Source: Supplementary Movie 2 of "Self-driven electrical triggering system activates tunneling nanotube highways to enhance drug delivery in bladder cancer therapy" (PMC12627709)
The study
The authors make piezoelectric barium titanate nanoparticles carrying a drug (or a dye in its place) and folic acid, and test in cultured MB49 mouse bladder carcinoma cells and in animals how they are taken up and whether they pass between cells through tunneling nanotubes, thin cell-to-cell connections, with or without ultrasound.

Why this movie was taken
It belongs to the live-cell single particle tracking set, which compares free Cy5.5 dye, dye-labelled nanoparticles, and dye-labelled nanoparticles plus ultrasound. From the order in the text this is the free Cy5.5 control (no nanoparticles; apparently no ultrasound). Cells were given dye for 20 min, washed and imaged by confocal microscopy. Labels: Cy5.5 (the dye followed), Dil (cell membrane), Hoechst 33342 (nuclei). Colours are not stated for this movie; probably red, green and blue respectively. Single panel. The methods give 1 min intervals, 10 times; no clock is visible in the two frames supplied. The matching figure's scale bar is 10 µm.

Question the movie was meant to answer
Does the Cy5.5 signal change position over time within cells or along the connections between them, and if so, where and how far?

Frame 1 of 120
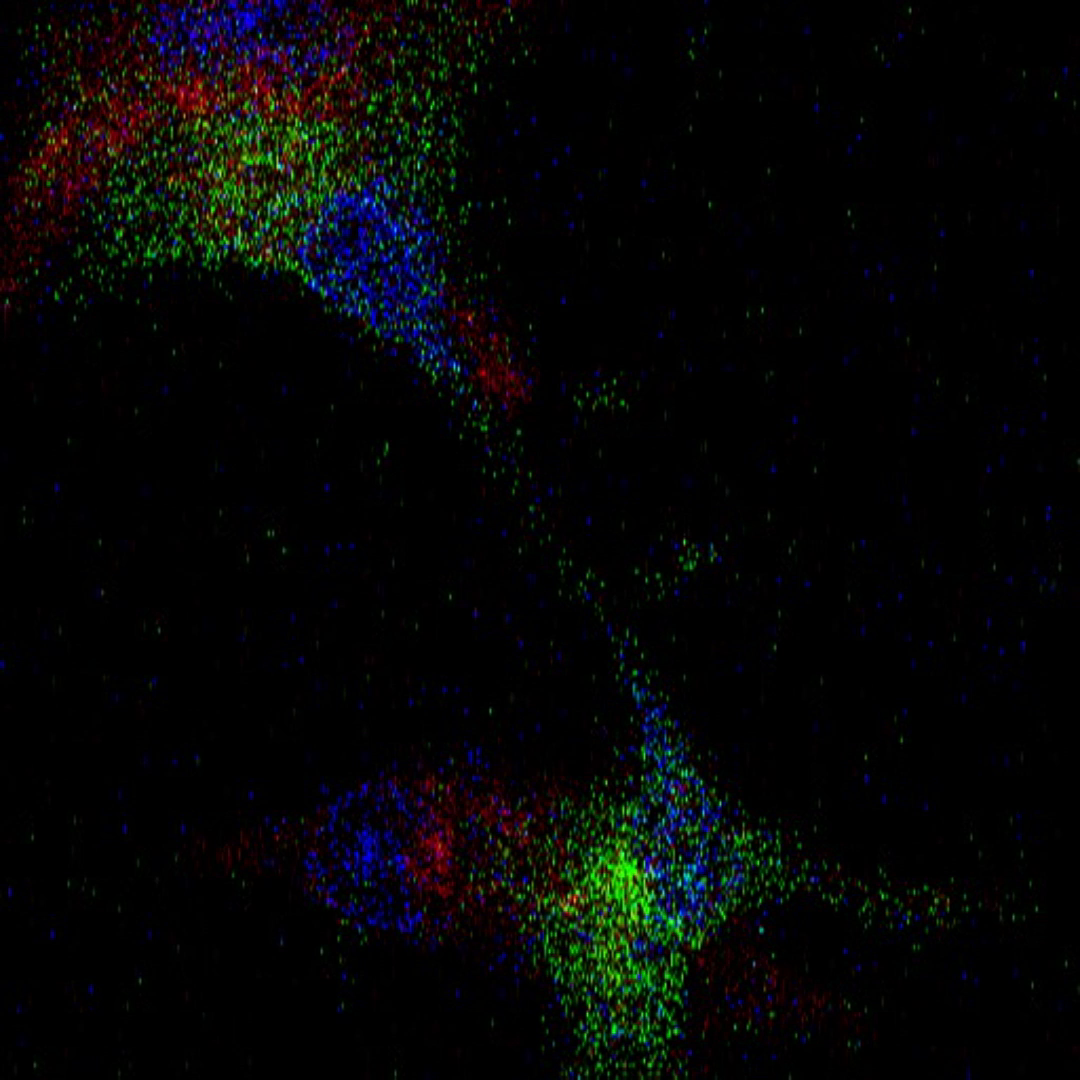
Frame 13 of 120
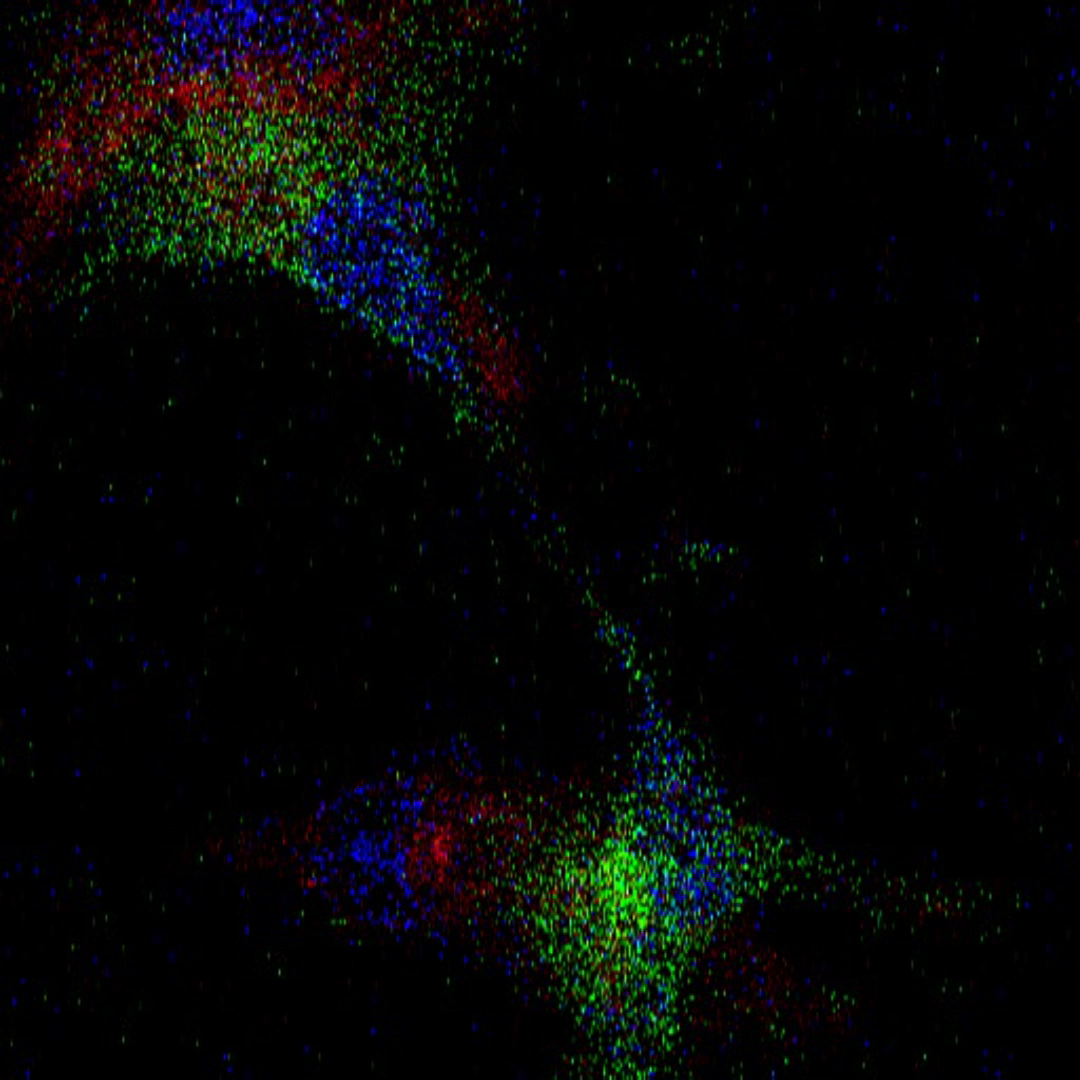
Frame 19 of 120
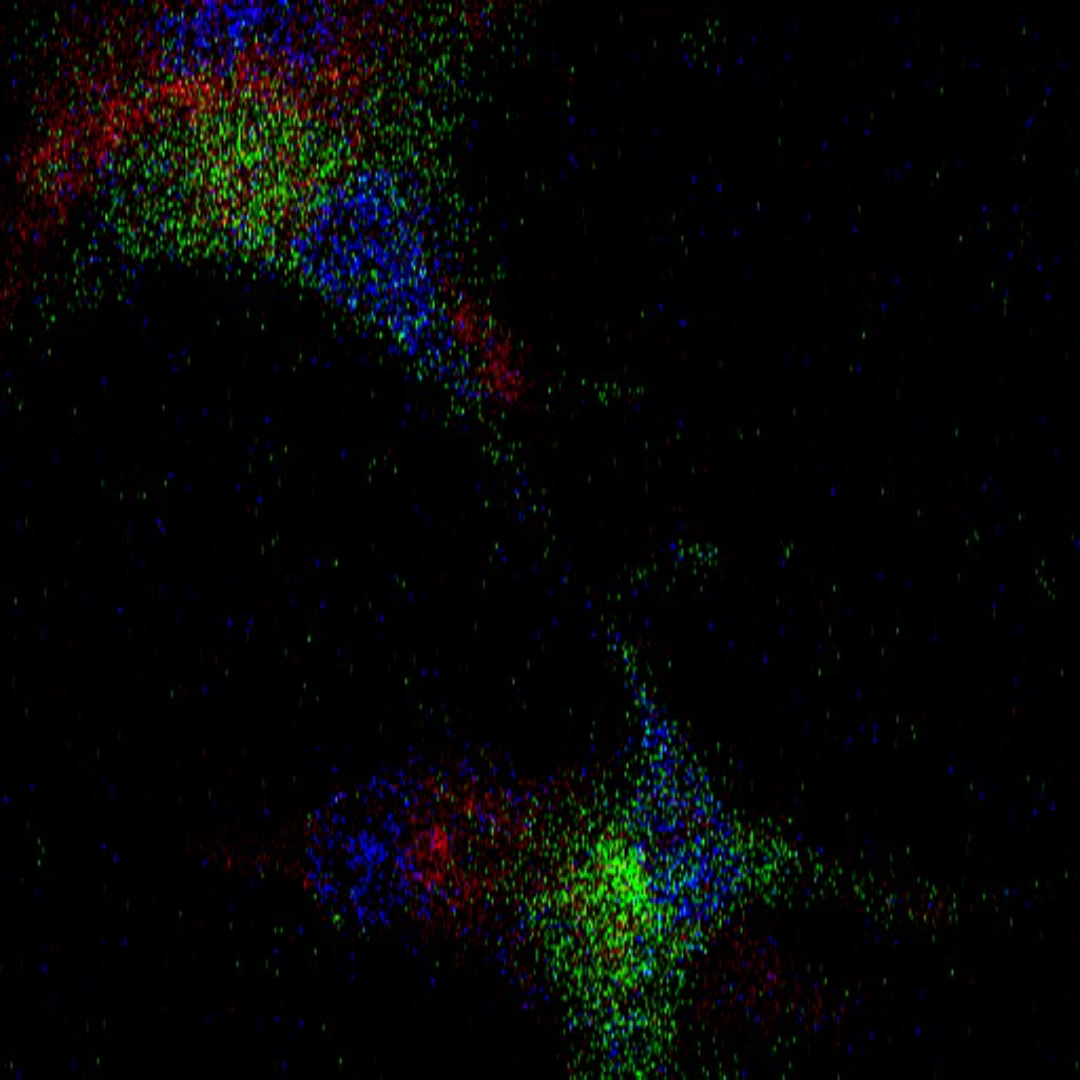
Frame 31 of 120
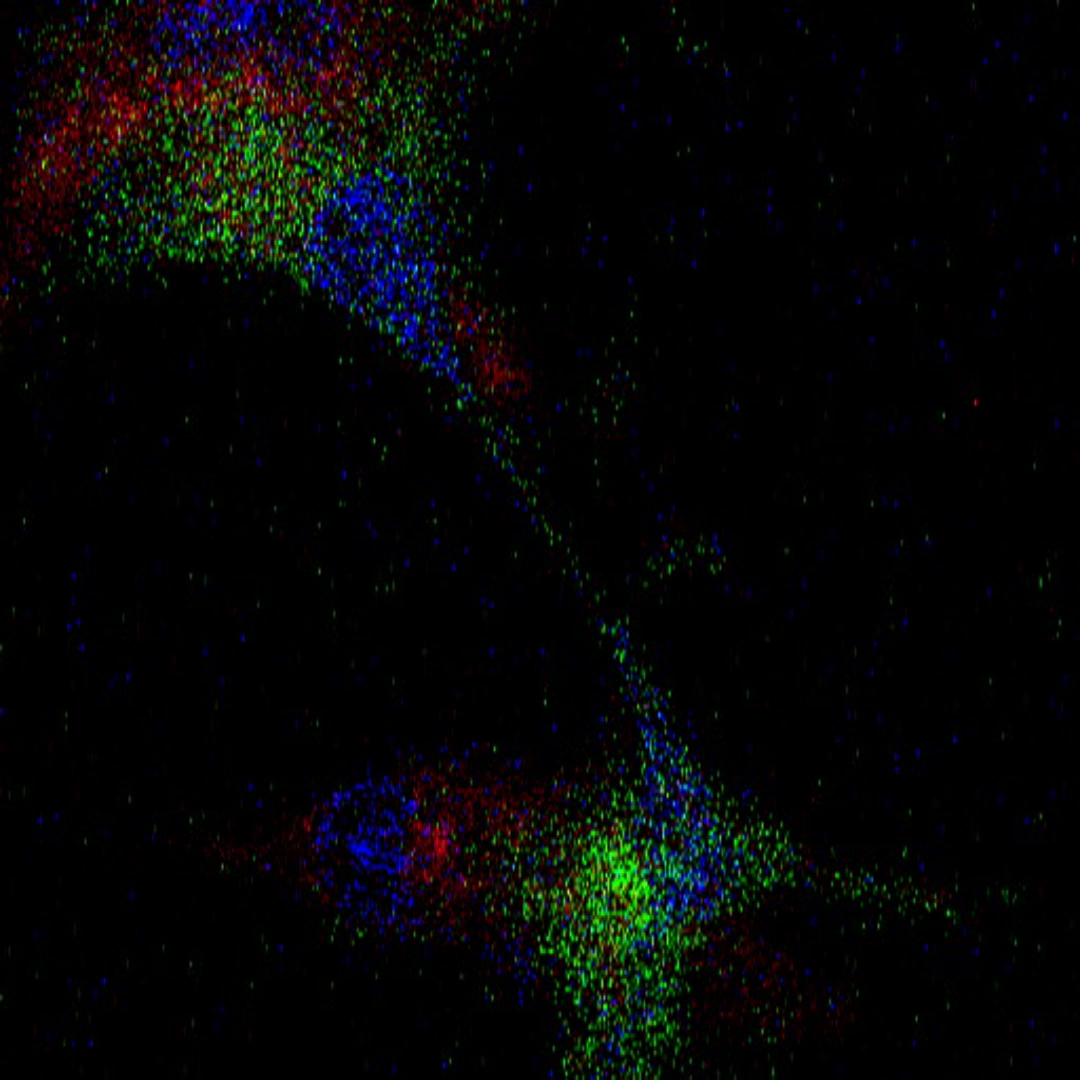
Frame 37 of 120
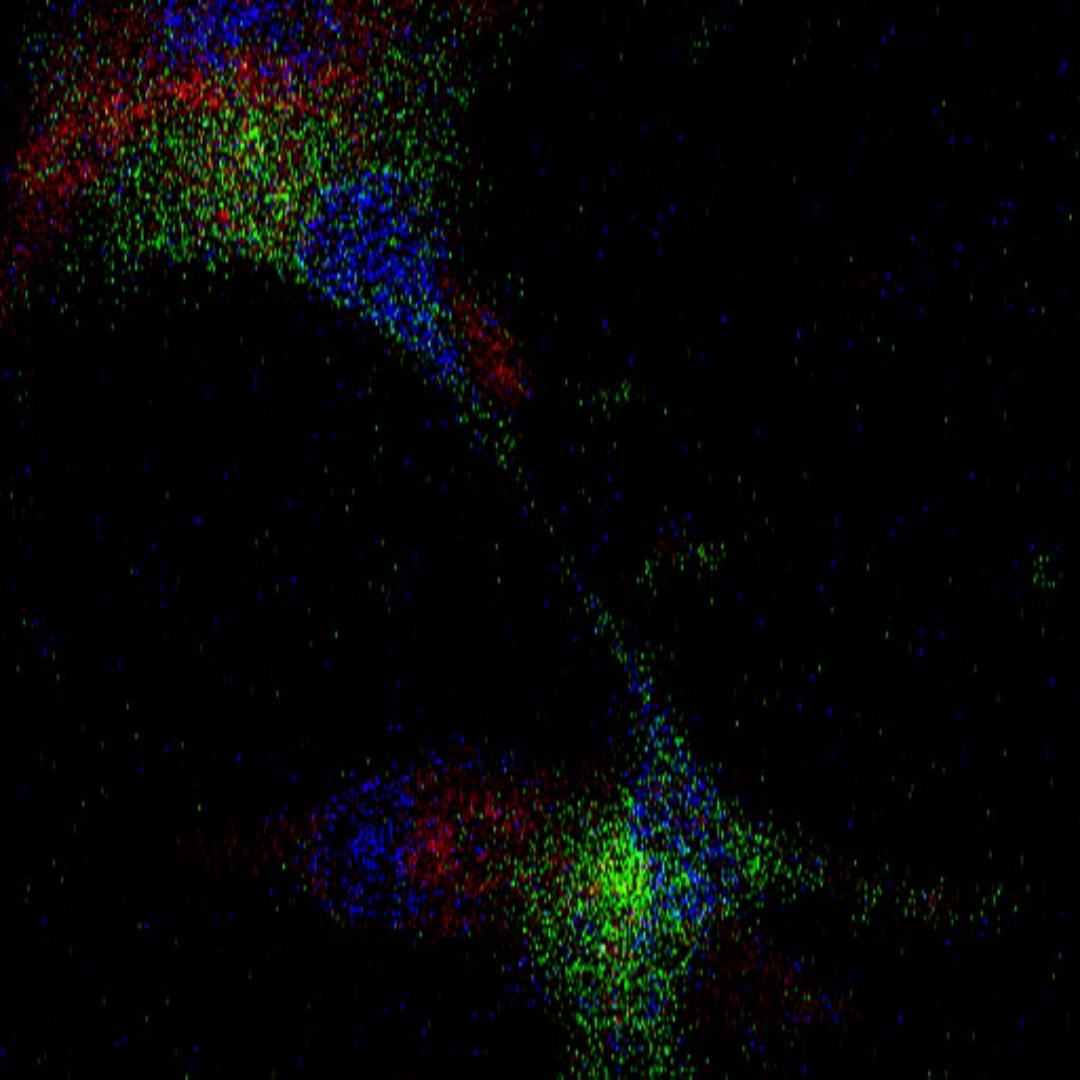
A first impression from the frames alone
Cells fall into two label classes, as in a donor/acceptor mixture. In both groups a Cy5.5-bright, DiI-poor territory lies against a DiI-rich one, and the two visibly connected cells are both DiI-rich. If every cell had been given both dyes, a membrane dye should not miss whole cells twice. Nanotube transfer assays often mix separately labelled donors and acceptors. If that was done here, Cy5.5 points inside the DiI-rich cells, densest on the flank touching the Cy5.5-bright lower neighbour, would be either overlap from DiI or dye passed at cell contact, not dye each cell took up itself. The pattern is seen; the mixed-culture reading is a guess that the stated protocol does not mention.

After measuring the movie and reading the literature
Membrane dye misses a cell: probably patchy staining
In this control movie one of four cells took up almost no membrane dye while holding as much of the tracked dye as its neighbour, which fits uneven staining of a single culture better than two separately labelled cell populations that were mixed.

The membrane dye DiI is very uneven in this free-dye control. Around the 4 nuclei in the field, measured identically, DiI is 2.4, 19.0, 19.4 and 36.4 grey levels: 1 of 4 is clearly DiI-poor. In both cell groups a DiI-poor territory lies against a DiI-rich one, the same in 20 of 20 scans. That much is real, in one field.

Two tests a mixed culture needs are missing: single-stain controls, and more free-dye fields. What can be measured does not support it. In a mixture of Cy5.5 donors and DiI acceptors, the DiI-poor cell should hold more Cy5.5. Its raw Cy5.5 is 14.2, against 14.5 and 12.5 in the two bridged DiI-rich cells. Some of that red may be DiI leaking into the Cy5.5 channel: the ratio floor allows up to about 0.25, and on the bridge the two channels match almost fully (0.90-0.92). But within the lower DiI-rich cell red structure follows DiI only partly (0.23-0.47), and video compression explains only 4-9%. The claimed concentration of Cy5.5 on the touching flank is undecided: the raw profile has a second peak inside the cell, and a decline from the contact appears only if 0.20 or more of the DiI signal is subtracted.

I favour patchy staining of one culture (about 65%), possibly with cells lying over one another. The methods describe one dish and no mixing, but give no DiI loading step for this experiment. Fig. 5f, where DiI was added to the whole dish, shows bright cells among many nuclei with no visible DiI, by eye. Red, DiI-poor pieces come out beyond both DiI-rich cells, which suggests overlap. Published work found a single DiI bath labelling about 80% of cells (PMC10353338).

Results against my reading: no DiI-poor cell among about 23 nuclei in Movies 3 and 4, whose DiI range is 2.2-2.7-fold against 15-fold here; even DiI rims in Fig. 4b, in fixed cells; and channels that share noise in the video. A mixture in which one part was DiI-stained and all cells then received Cy5.5 would also fit, so mixing keeps about 10%. The cause of the missing DiI is untested.

The paper prints the field as Fig. 5k-a without comment. The lesson is practical: in this movie DiI does not outline every cell and cannot say which cells are joined.

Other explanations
1. Donor/acceptor mixture, deliberate or accidental (about 10%). For: 15-fold DiI range; opposite neighbours in 2 of 2 groups; no DiI-poor cell in Movies 3 and 4, so ordinary staining in this lab need not leave gaps. Against: SPT methods describe one dish, dye, wash, image, no mixing; Cy5.5 does not sort the cells; the paper's stated co-culture is the luciferase assay only. A mixture with DiI in one part and Cy5.5 given to all afterwards would fit the pixels and is not excluded.

2. Red in the DiI-rich cells is all DiI crosstalk, making labels exclusive (about 10%). For: R/G floor 0.21-0.25 would cut the lower-right peak from 33 to 7; bridge correlation 0.90-0.92. Against: correlation 0.23-0.47 in the cell body; 19-21 units left in the upper body at k=0.25-0.30, though an overlapping cell could supply them; puncta in the published Cy5.5-only panel, which is not proof against optical bleed.

3. Two cell states with different dye uptake, e.g. bridged sister cells (about 10%). For: bridged pair both take DiI, with blue signal in the bridge. Against/untested: no lineage or viability data; n=2.

4. Focal plane alone (about 5%). The DiI-poor nucleus and puncta look in focus.

5. Dye passed at contact: cannot be tested; no change over 20 scans and the gradient flips with the crosstalk value.

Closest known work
PMC10353338 (opened), nearest: MDA-MB-231 cells in 5 uM DiI for 20 min; about 80% labelled on day 0 against 99.7% with CellTrace, uneven and punctate, with later transfer. Same: one bath leaves a DiI-poor minority while another dye labels nearly all. Differs: suspension cells, flow cytometry, no Cy5.5 or nanotubes. Left as new: only that one MB49 field shows a similar pattern; no new biology.
PMC3124493 (opened): real two-colour co-culture (Qtracker 605/525), populations labelled apart and mixed 24 h. It is the design the reader guessed at; here no mixing is stated.
PMC5362504 (opened): T24/RT4 bladder cancer mixture with MitoTracker and CFSE; again a stated mixture.
PMC12627709 (source, opened).
PMC5699187, PMC13030966 (not opened, abstracts only): dye-transfer cautions.

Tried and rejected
Noise as the source of the split: same sign in 20/20 scans. Saturation, drift: negligible or small. Video colour compression as source of red under green: 4-9% in DiI-bright boxes. All red being crosstalk: disfavoured, not excluded; the synthetic control was rough (values above 1 because it shared scans with its source). Contact gradient: undecided. My first comparison set a 24-fold ratio of hand-placed boxes against per-nucleus ring means; corrected with one method for all movies: 15-fold against 2.3-2.7. Within-cell 95th/5th percentile DiI ratios are large everywhere (medians 28, 13, 145) because rings reach background, so that measure was not used. Movie 5, a cell without DiI, has perinuclear Cy5 puncta, so puncta need no labelled neighbour. Literature searches: checks.

